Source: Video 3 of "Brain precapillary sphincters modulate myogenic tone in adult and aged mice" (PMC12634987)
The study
The authors use in vivo two-photon microscopy through a cranial window over the barrel cortex of anaesthetised, ventilated mice. They examine precapillary sphincters, the narrowings where a penetrating arteriole joins a first-order capillary, which are encircled by contractile pericytes. Blood pressure is raised acutely by infusing angiotensin II into a vein for about 8 min, before and after laser ablation of the sphincter pericytes.

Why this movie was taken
It follows microvessels during an angiotensin II challenge in a mouse whose sphincter had already been ablated. The single greyscale panel appears to show FITC-dextran, a dye circulating in the blood plasma; red blood cells exclude it and look dark. An on-screen label marks angiotensin II; the printed clock is in minutes and reads 20.930 min at the end. Scale bar 20 µm. The mouse's age and strain (NG2-dsRed or C57Bl6/j), the frame interval, and whether frames are depth projections are not stated for this movie.

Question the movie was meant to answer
How do the vessels and the distribution of the dye behave over time during the blood pressure challenge after ablation?

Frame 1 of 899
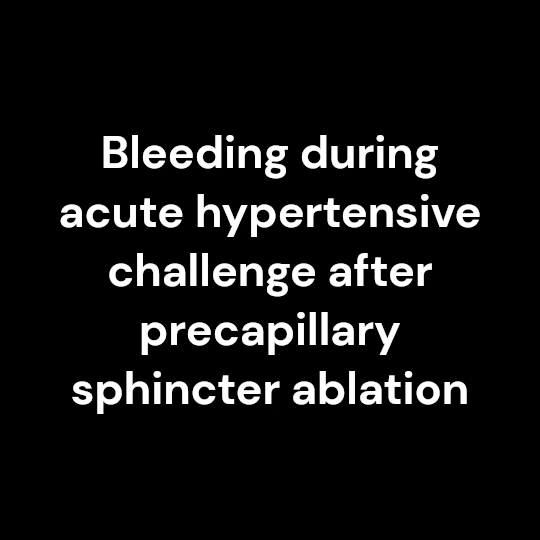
In the barrel cortex, penetrating arterioles dive from the surface and feed first-order capillaries through side branches. At some of these branch points, contractile pericytes encircle the vessel and form a precapillary sphincter. By tightening or relaxing there, the pericytes set the resistance of the inlet, so they share out blood between branches and lower the pressure reaching the thin-walled capillary beyond. Angiotensin II raises systemic pressure mainly by constricting peripheral arteries. Brain arterioles normally answer a pressure rise with myogenic constriction, although angiotensin II may also act directly on cerebral mural cells.

Here the sphincter pericytes have already been killed by laser, so the experiment asks whether the downstream capillary bed can withstand the surge without them. FITC-dextran should stay in the plasma while the endothelial barrier holds; dye spreading into the tissue would report a breach. Laser injury to the endothelium itself could also weaken the wall, so a leak would not by itself prove that lost pericyte tone was the cause.

This opening frame is only a title card announcing bleeding during the hypertensive challenge. It shows no vessels, so baseline calibre, flow and barrier integrity cannot yet be judged, and the bleeding remains the authors' claim until the frames show it.

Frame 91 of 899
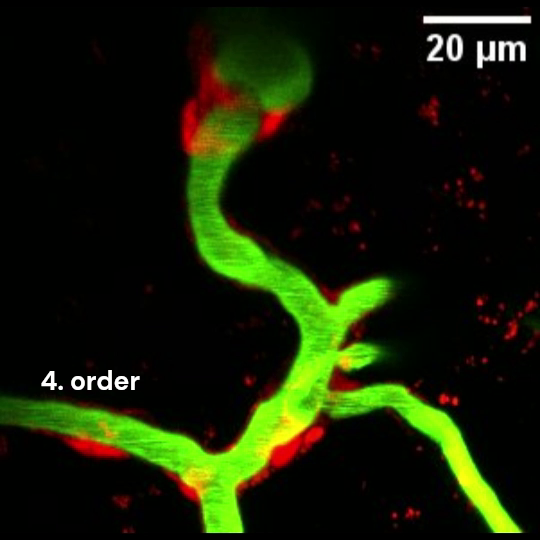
The capillary bed is perfused and its barrier looks intact: FITC-dextran fills the lumens with sharp edges and no haze in the tissue, while fine dark streaks fit red cells passing during the scan. A penetrating arteriole feeds a first-order capillary, which branches down to the vessel labelled fourth order.

A second signal, probably NG2-dsRed, marks mural cells and would imply the reporter strain. Cells wrap the capillary inlet, where a sphincter would sit, and rounded pericyte bodies bulge from the downstream walls, with processes overlapping the lumen. Because the inlet cells still fluoresce, this may be a map taken before ablation; surviving neighbours or leftover dsRed are also possible, so the signal alone does not prove they can contract. Scattered tissue puncta could be autofluorescent lipofuscin.

With no clock or angiotensin II label, this serves as an anatomical reference, and shows no pressure response or bleeding yet.

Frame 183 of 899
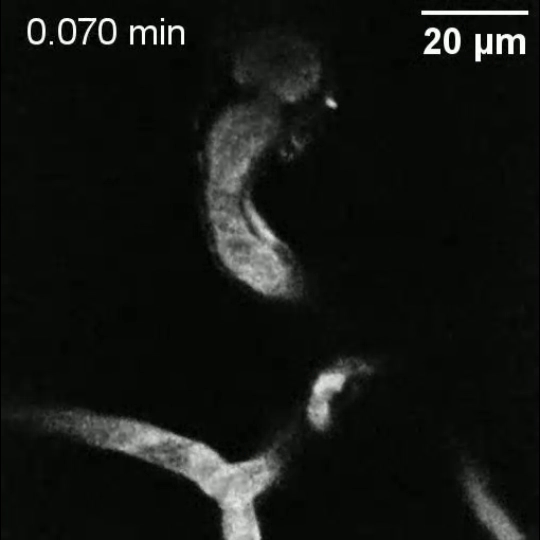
The functional recording begins with the vessels perfused and largely tight, apparently before angiotensin II takes effect, as no infusion label has appeared. FITC-dextran fills the penetrating arteriole, first-order capillary and fourth-order branch, while the surrounding tissue stays dark. The missing stretch between the first-order and fourth-order segments probably lies outside this thinner optical plane; the dye-filled fourth-order vessel argues against a complete blockage.

The labelled reference confirms that the mural cells wrap a sphincter and probably shows it before ablation. Granular signal now sits beside the inlet, about where one of those cells lay, so it is probably debris or dye at the laser lesion. The proximal first-order capillary also looks somewhat wider than in the reference, as expected if ablation removed contractile tone, though the imaging planes differ.

A thin dye strip runs along its inner curve, separated from the main lumen by a dark line. Plasma may have entered a wall or perivascular cleft there, making it a site to watch for leakage.

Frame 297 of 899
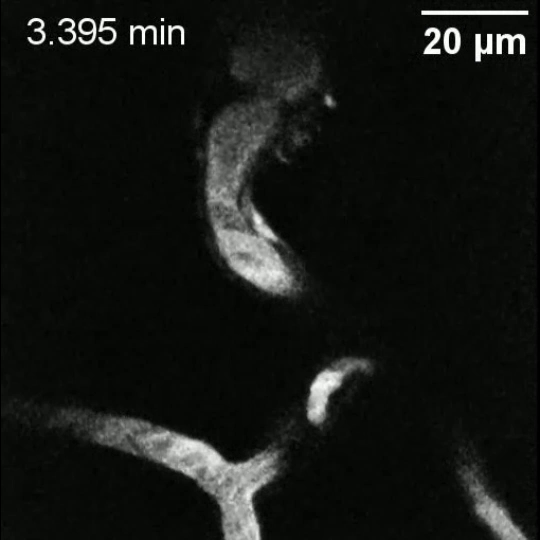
The bed holds steady through about 3.4 min of what is probably pre-infusion baseline, since no angiotensin II label has appeared. Red cells are still passing: their dark shadows are rearranged at each time point in the first-order capillary, the downstream fork and the narrow fourth-order branch. Capillary widths barely change, with the first-order capillary about 9.5 µm across near its inlet, and the fork and its branches keep sharp edges. FITC-dextran stays out of the tissue, so losing the sphincter pericytes has not by itself produced a visible leak at resting pressure. Elsewhere, successful ablation of single pericytes likewise caused no overt 70 kDa dye leak in healthy adult mice (PMC9205398).

The dye strip along the inner curve of the first-order capillary persists without spreading. It is probably a confined plasma pocket, brighter than the lumen because red cells cannot enter; an endothelial fold or a cell bulging into the lumen could also divide it off. The granular signal beside the inlet changes slightly in shape but does not expand, which fits debris better than active leakage.

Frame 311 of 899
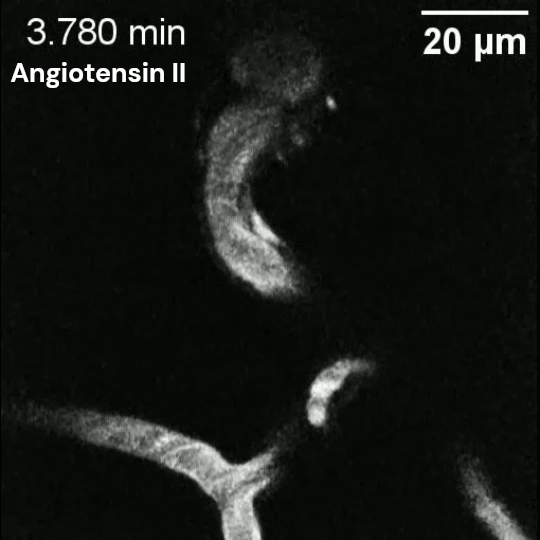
Angiotensin II infusion is now marked, its label having appeared between about 3.6 and 3.75 min, but the microvessels have not visibly responded. The marked infusion is at most about 10 s old. The peptide must still reach the peripheral arteries and constrict their smooth muscle before pressure climbs, so pressure at this inlet has probably risen little, and the lack of response says nothing yet about how the ablated segment bears load. The label also supports treating the preceding minutes as baseline.

The first-order capillary, fork and fourth-order branch keep their calibre, and the tissue stays free of FITC-dextran. The plasma pocket on the inner curve and the granules at the lesion have not grown. Red-cell shadows look more streaked in the first-order capillary and fork, but this pattern reshuffles every couple of seconds, so it shows continuing flow without establishing faster flow. If the inlet has lost its tone, rising pressure should stretch it passively.

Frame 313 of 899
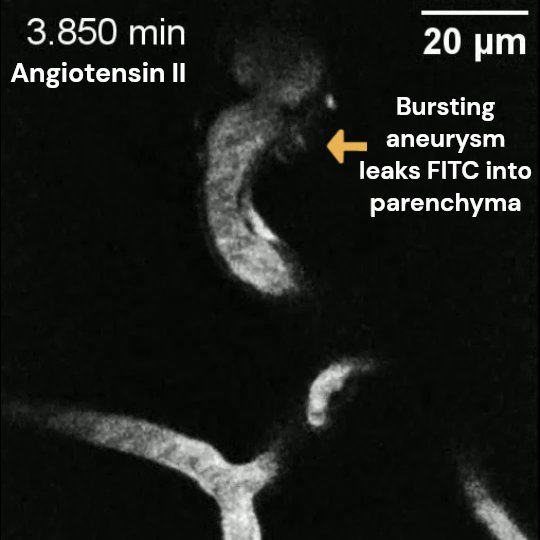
The authors now mark the lesion beside the capillary inlet as a bursting aneurysm, but the vessel shows no clear rupture yet. Only about 4 s have passed, and the granular signal there has merely become a faint, irregular smear, a change no larger than its earlier flicker. The tissue beyond stays free of FITC-dextran, and the first-order capillary and downstream branches keep their calibre, so the label probably marks where leakage will become visible.

My earlier preference for debris now looks weaker: the patch may be plasma in a small outpouching of the laser-damaged wall, although its outline is too ragged here to confirm an aneurysm. Such a pouch would be vulnerable, because wall stress rises with pressure and radius and falls with wall thickness, and the encircling pericytes are gone. With the marked infusion at most about 15 s old, pressure may have barely risen, so a leak this early could also reflect the laser injury itself.

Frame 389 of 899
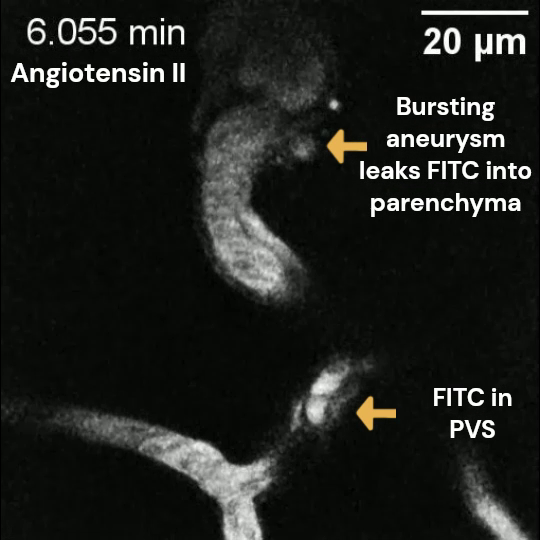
FITC-dextran is now escaping from the circulation, first around the penetrating arteriole and then downstream: the first convincing barrier failure. From about 4.3 to 4.6 min a faint sheath grows around the arteriole. It is plain by about 5 min, with a dark band, probably the wall, dividing it from a lumen that has not widened, and it continues as a thin rim along the outer wall of the first-order capillary. Around the short curved segment near the fork, haze follows on the concave side from about 5.5 min and reaches both sides by 6.06 min, supporting the authors' reading of dye in the perivascular space (PVS). This order suggests that plasma leaks near the lesion and tracks along the vessels, although the stretch between the two sites is out of plane and a second leak is possible.

The start, within a minute of the infusion label, fits an early pressure rise: in the authors' companion recording of an intact sphincter, pressure begins to climb about half a minute after the label, with no visible dye sheath. Near its inlet the first-order capillary widens from about 9.5 to 11 µm between 3.8 and 4.3 min, consistent with passive stretch, though a small focus shift could contribute. Its inner plasma strip dims and merges with the lumen, so that pocket is less stable than I suggested. The patch at the lesion has condensed into a rounder bleb, strengthening the aneurysm reading, but the parenchyma remains largely dark.

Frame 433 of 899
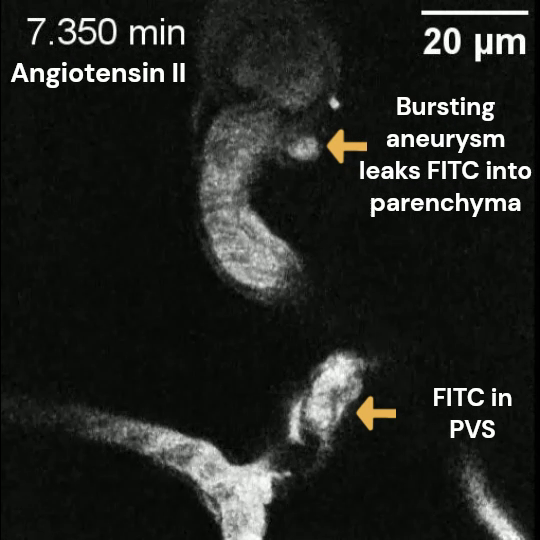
Escaped plasma is filling the perivascular space faster than it clears, while the parenchyma stays largely dark. The sheath around the arteriole keeps brightening around an unchanged lumen, and the rim along the outer wall of the first-order capillary strengthens with it; a dark line now divides that rim from the lumen, which favours perivascular dye over defocus. Around the short segment near the fork, FITC-dextran brightens into a near-complete sleeve by about 6.5 min. The convex side then settles into a thin crescent, still divided from the lumen by a dark line, while the concave side nearly merges with the lumen.

Dye next reaches the fork. Thin lines appear on both sides of its stem at about 6.5 to 7.0 min and then blend with the lumen, so the stem's apparent width grows from about 6 to more than 8 µm without proving that the vessel itself dilates. A small spur stands out by about 6.9 min and a short line beneath the side branch by about 7.2 min. Plasma is therefore probably tracking along the vessels away from the lesion. The dark pocket between sleeve and fork, partly outlined by dye, could be a mural cell body or lumen outside the focal plane.

Upstream, the bleb at the lesion becomes rounder and brighter, about 5.5 by 4 µm, as expected if pressure is filling a weak pouch, but it has not visibly burst. Red-cell shadows keep changing, so flow continues despite the leak.

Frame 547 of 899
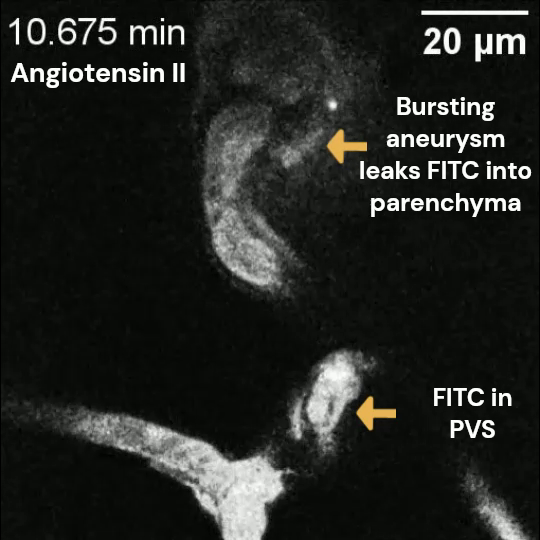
The lesion's bleb gives way, and plasma now enters the parenchyma, not just the perivascular space. The bleb brightens and lengthens to about 9 by 4 µm at 8.9 min, then dims abruptly near 9.1 min as a FITC-dextran haze appears at about 9.2 to 9.3 min. The haze spreads beside the arteriole and inside the capillary's curve while the bleb shrinks to a ragged streak. That sequence supports a pressurised pouch rupturing and emptying, confirming the authors' label, although the tear itself is not resolved. Round areas roughly 10 µm across stay dark as the haze spreads around them; they are probably cell bodies that exclude the dye, which would place the plasma in the extracellular space between cells.

Near its inlet the first-order capillary narrows as the haze appears, returning to about 9.5 µm, its width before the infusion. Pressure escaping through the breach would remove the earlier stretch; surrounding fluid, surviving mural cells or focus drift may contribute. Distally, a dye strip reappears along the inner curve, probably perivascular plasma.

Downstream, the sleeve persists and the dye line flanking the fork's side branch lengthens by about 8.5 min, suggesting further perivascular spread. Shifting red-cell shadows show that this branch still carries blood.

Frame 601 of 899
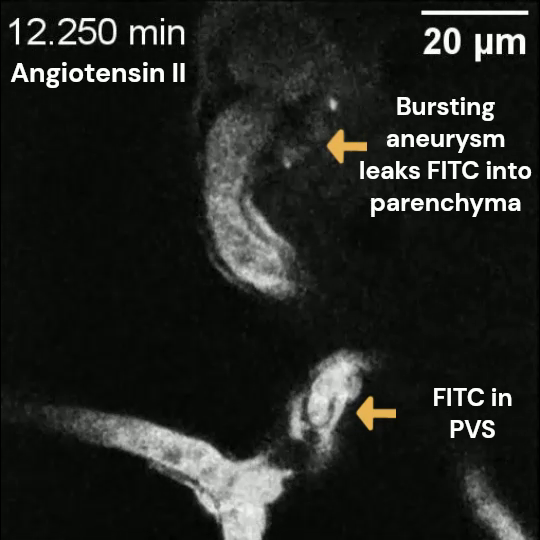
The burst spends itself: parenchymal dye peaks at about 11 min and then thins near the lesion as it spreads outward. The ragged streak of FITC-dextran at the lesion fades to a few puncta by about 11.4 min, no new pulse follows, and round areas of tissue still exclude the dye. The breach may have been plugged by platelets or collapsed, leaving dye to disperse; after laser rupture of cortical arterioles elsewhere, a clot limits bleeding but may let plasma through for longer than red cells (PMC3197572).

The sheath around the penetrating arteriole also reaches its brightest near 11 min and begins to fade, so the supply to the perivascular space is probably falling too. Around the distal first-order capillary, dye concentrates instead: the strip on the inner curve sharpens by about 11 min, and from about 11.4 min the rim on the outer wall becomes a bright thin line with a dark gap between it and the lumen. The link to the downstream sleeve remains out of plane.

The capillary's inlet stays at its pre-infusion width, so the narrowing at rupture looks more like lost stretch than progressive compression. Downstream, the sleeve and the line beside the fork's branch persist while red-cell shadows keep changing, so perfusion continues. If the infusion lasted about 8 min from the label's appearance, it has just ended, and falling pressure may be helping the leak subside.

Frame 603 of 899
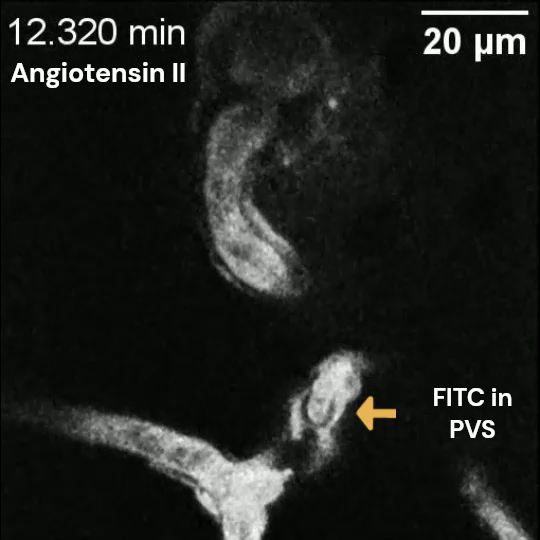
The leak shows no real change over these 4 s, and the authors have removed the bursting-aneurysm label, which probably closes their annotation of the event without showing that the wall has sealed. The tissue it covered holds only a faint haze that weakens with distance, so the escaped FITC-dextran is concentrated close to the lesion. No new bright plume surrounds the remaining puncta. That fits residual plasma dispersing after the pouch emptied, although a slow leak balanced by dispersal would look similar.

The first-order capillary keeps its width within frame-to-frame scatter. Perivascular dye still flanks its distal part and the downstream segment, and a fading sheath still surrounds the arteriole. Red-cell shadows have rearranged in the fork's side branch, so blood still reaches it while the angiotensin II label remains.

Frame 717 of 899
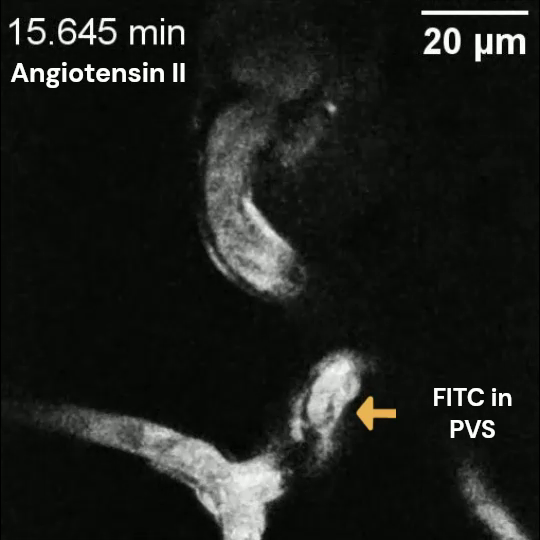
Escaped plasma now separates into two fates: it clears from around the penetrating arteriole but stays beside the capillaries. The arteriole's sheath fades to less than half its peak by 15.6 min while the lumen keeps its brightness and outline, so focus loss or bleaching alone is unlikely; dye is probably being carried off or diluted along the periarteriolar space. FITC-dextran still lines both sides of the downstream segment and of the distal first-order capillary. There the inner strip brightens until about 14.6 min and the outer line becomes almost as bright as the lumen, which suggests that this large tracer is trapped beside the capillary wall.

Parenchymal haze keeps thinning near the lesion but has spread outward, still skirting the round dark cell bodies. A faint elongated patch appears inside the curve near the inlet by about 15 min and persists. It could be a small renewed leak, but the surrounding haze does not rise with it, so a clot or an existing pool brought into focus is at least as plausible; the downstream sleeve and the fork's spur also dim slightly around 15.5 min, which supports a small shift.

Shifting red-cell shadows show that the fork's branch still carries blood. The angiotensin II label has now lasted about 12 min, beyond the stated infusion of about 8 min, so it cannot be taken as a sign that pressure is still high.

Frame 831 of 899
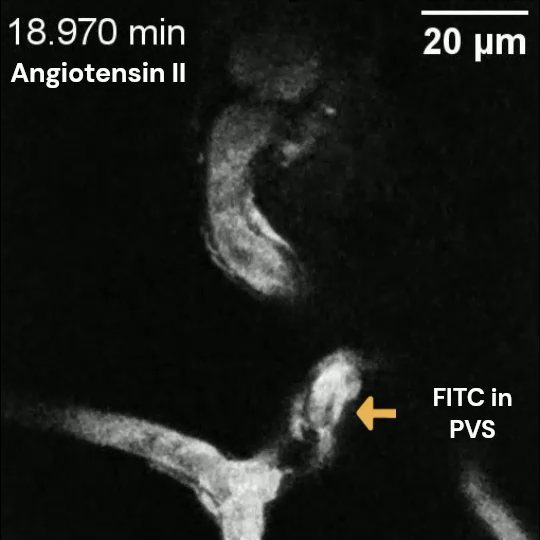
The leak no longer visibly expands, and the perivascular dye is slowly thinning. The sheath around the penetrating arteriole has nearly gone. FITC-dextran still ensheathes the downstream segment, but its convex crescent is fading, and the outer line on the distal first-order capillary passes its peak at about 16 to 17 min. A dark gap again separates the inner strip from the lumen. Beneath the fork's side branch the flanking dye line keeps its extent, which argues against continued spread.

At the lesion, the elongated patch brightens until about 16.7 min, then shrinks to ragged clumps without a new parenchymal plume. The surrounding haze goes on declining, so a sustained new leak is unlikely; plasma caught in a clot or damaged tissue would fit, with small focus changes adding to the flicker.

Vessel widths show no lasting change: the first-order inlet, near 9 µm, is close to its pre-infusion width, and red-cell shadows still rearrange. Pressure has probably eased if infusion lasted about 8 min from the label's appearance, and clearance may now outpace what little leaks, so persistent dye need not mean continuing leakage.

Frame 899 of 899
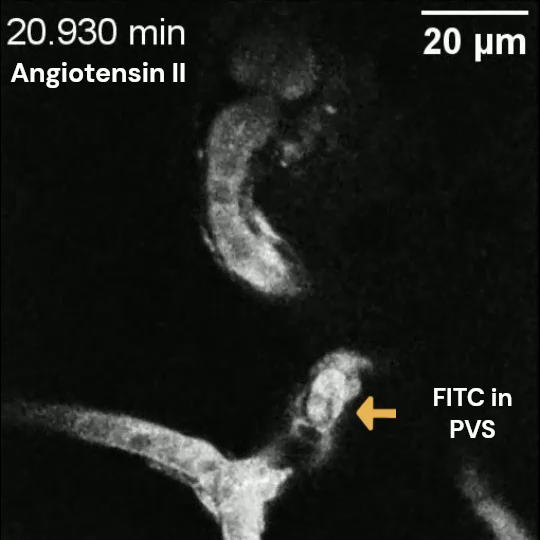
The leak ends as a shrinking, uneven pool: plasma lingers beside the capillaries while blood still flows past it. The sheath around the penetrating arteriole is almost back to its pre-infusion level, and the convex crescent of the downstream sleeve has lost about half its peak brightness, whereas FITC-dextran on the sleeve's concave side and beside the fork's branch has hardly changed. Around the distal first-order capillary the outer line fades while the inner strip remains. At the lesion the patch breaks into puncta with no fresh plume, which fits dye held in a clot or damaged tissue, and nearly half the peak parenchymal haze remains, still outlining dark cell bodies. Red cells cast rounded shadows in the side branch, more like baseline than the streaks of the pressure rise. Flow may have slowed as pressure eased, but speed was not measured.

Over the whole movie, dye entered the space around the arteriole within a minute of the infusion label, reached the downstream segment by about two minutes, and burst into the parenchyma near 9.2 min. The wall was therefore probably already leaking before the visible rupture. The dye shows plasma escape; red cells outside the vessels were not resolved. The timing implicates pressure, but without an unablated comparison here, lost pericyte support and direct laser injury cannot be separated.

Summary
Contractile pericytes at a precapillary sphincter normally set inlet resistance and lower the pressure reaching thin-walled capillaries. Here they had been laser-ablated, so the movie tests the remaining barrier under an angiotensin II surge. Until about 3.6 min the vessels were perfused and FITC-dextran stayed out of the tissue, apart from a narrow plasma pocket beside the first-order capillary and granular signal at the lesion. The infusion label appeared at about 3.67 min. The first-order inlet widened from about 9.5 to 11 µm by 4.3 min, and from about 4.3–4.6 min plasma formed a sheath around the penetrating arteriole that continued along the outer wall of the first-order capillary. It reached a downstream segment at about 5.5–6.06 min, forming a near-complete sleeve by 6.5 min, and the fork by about 7 min. Meanwhile the lesion signal rounded into a bleb, about 5.5 µm long at 7.35 min and 9 µm at 8.9 min. It dimmed abruptly as a parenchymal haze appeared at about 9.2–9.3 min, consistent with rupture, and the inlet returned to its baseline width. Haze and periarteriolar dye peaked near 11 min. By 20.93 min the periarteriolar sheath had almost cleared and nearly half the haze remained, while much of the pericapillary dye persisted. Shifting red-cell shadows showed that blood still flowed.

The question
The movie answers the descriptive question clearly and the causal one only partly. FITC-dextran was largely confined at baseline (frame 297), entered the space around the arteriole and then the downstream perivascular space after infusion began (389, 433), and spread into parenchyma around dye-excluding cell bodies as the bleb collapsed (547). Parenchymal dye thinned and spread without fully clearing, and perivascular dye persisted mainly beside capillaries (603, 717, 899). The arteriole lumen kept its edges throughout, so neither its distension nor focus drift alone is likely to explain the sheath. First-order capillary calibre rose and fell without lasting change. Blood pressure is not displayed and red cells outside vessels are not resolved. In a companion recording of an intact sphincter, pressure rose soon after the label with no visible dye sheath, and angiotensin II hypertension left the barrier intact in another study (PMC6242982), so raised pressure alone is an unlikely cause. Those are other animals, however, and laser damage to the wall is a known pitfall of pericyte ablation (PMC9205398), so lost pericyte support and direct laser injury cannot be separated.

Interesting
1. Perivascular dye appeared around the arteriole about a minute before it appeared downstream, and almost five minutes before the bleb burst. Plasma probably leaked near the lesion and tracked along the vessels in both directions, though a second site may have failed. The order is fairly certain, the route is not. Fast volumetric imaging with a second tracer injected after the burst could show where dye enters and whether leakage continues.

2. A plasma strip lay along the first-order capillary's inner curve before infusion, merged with the lumen as the capillary widened, and reappeared when it narrowed. It may mark an early wall or perivascular breach; an endothelial fold is possible. Confidence is low to moderate. Imaging before and after ablation, then electron microscopy of the same site, would distinguish these.

3. Periarteriolar dye lost most of its signal between about 11 and 20 min, while dye on the concave side of the downstream sleeve kept about 85% of its peak. Fluid may flush the space around arterioles but trap large molecules beside capillaries. In mice, angiotensin II hypertension slows net fluid flow around surface arteries (PMC6242982), so clearance could have improved as pressure fell; a dwindling leak would also fit. Confidence in the difference is moderate, in the cause low. Arterial pressure recording with a tracer placed directly in the perivascular space would test it.

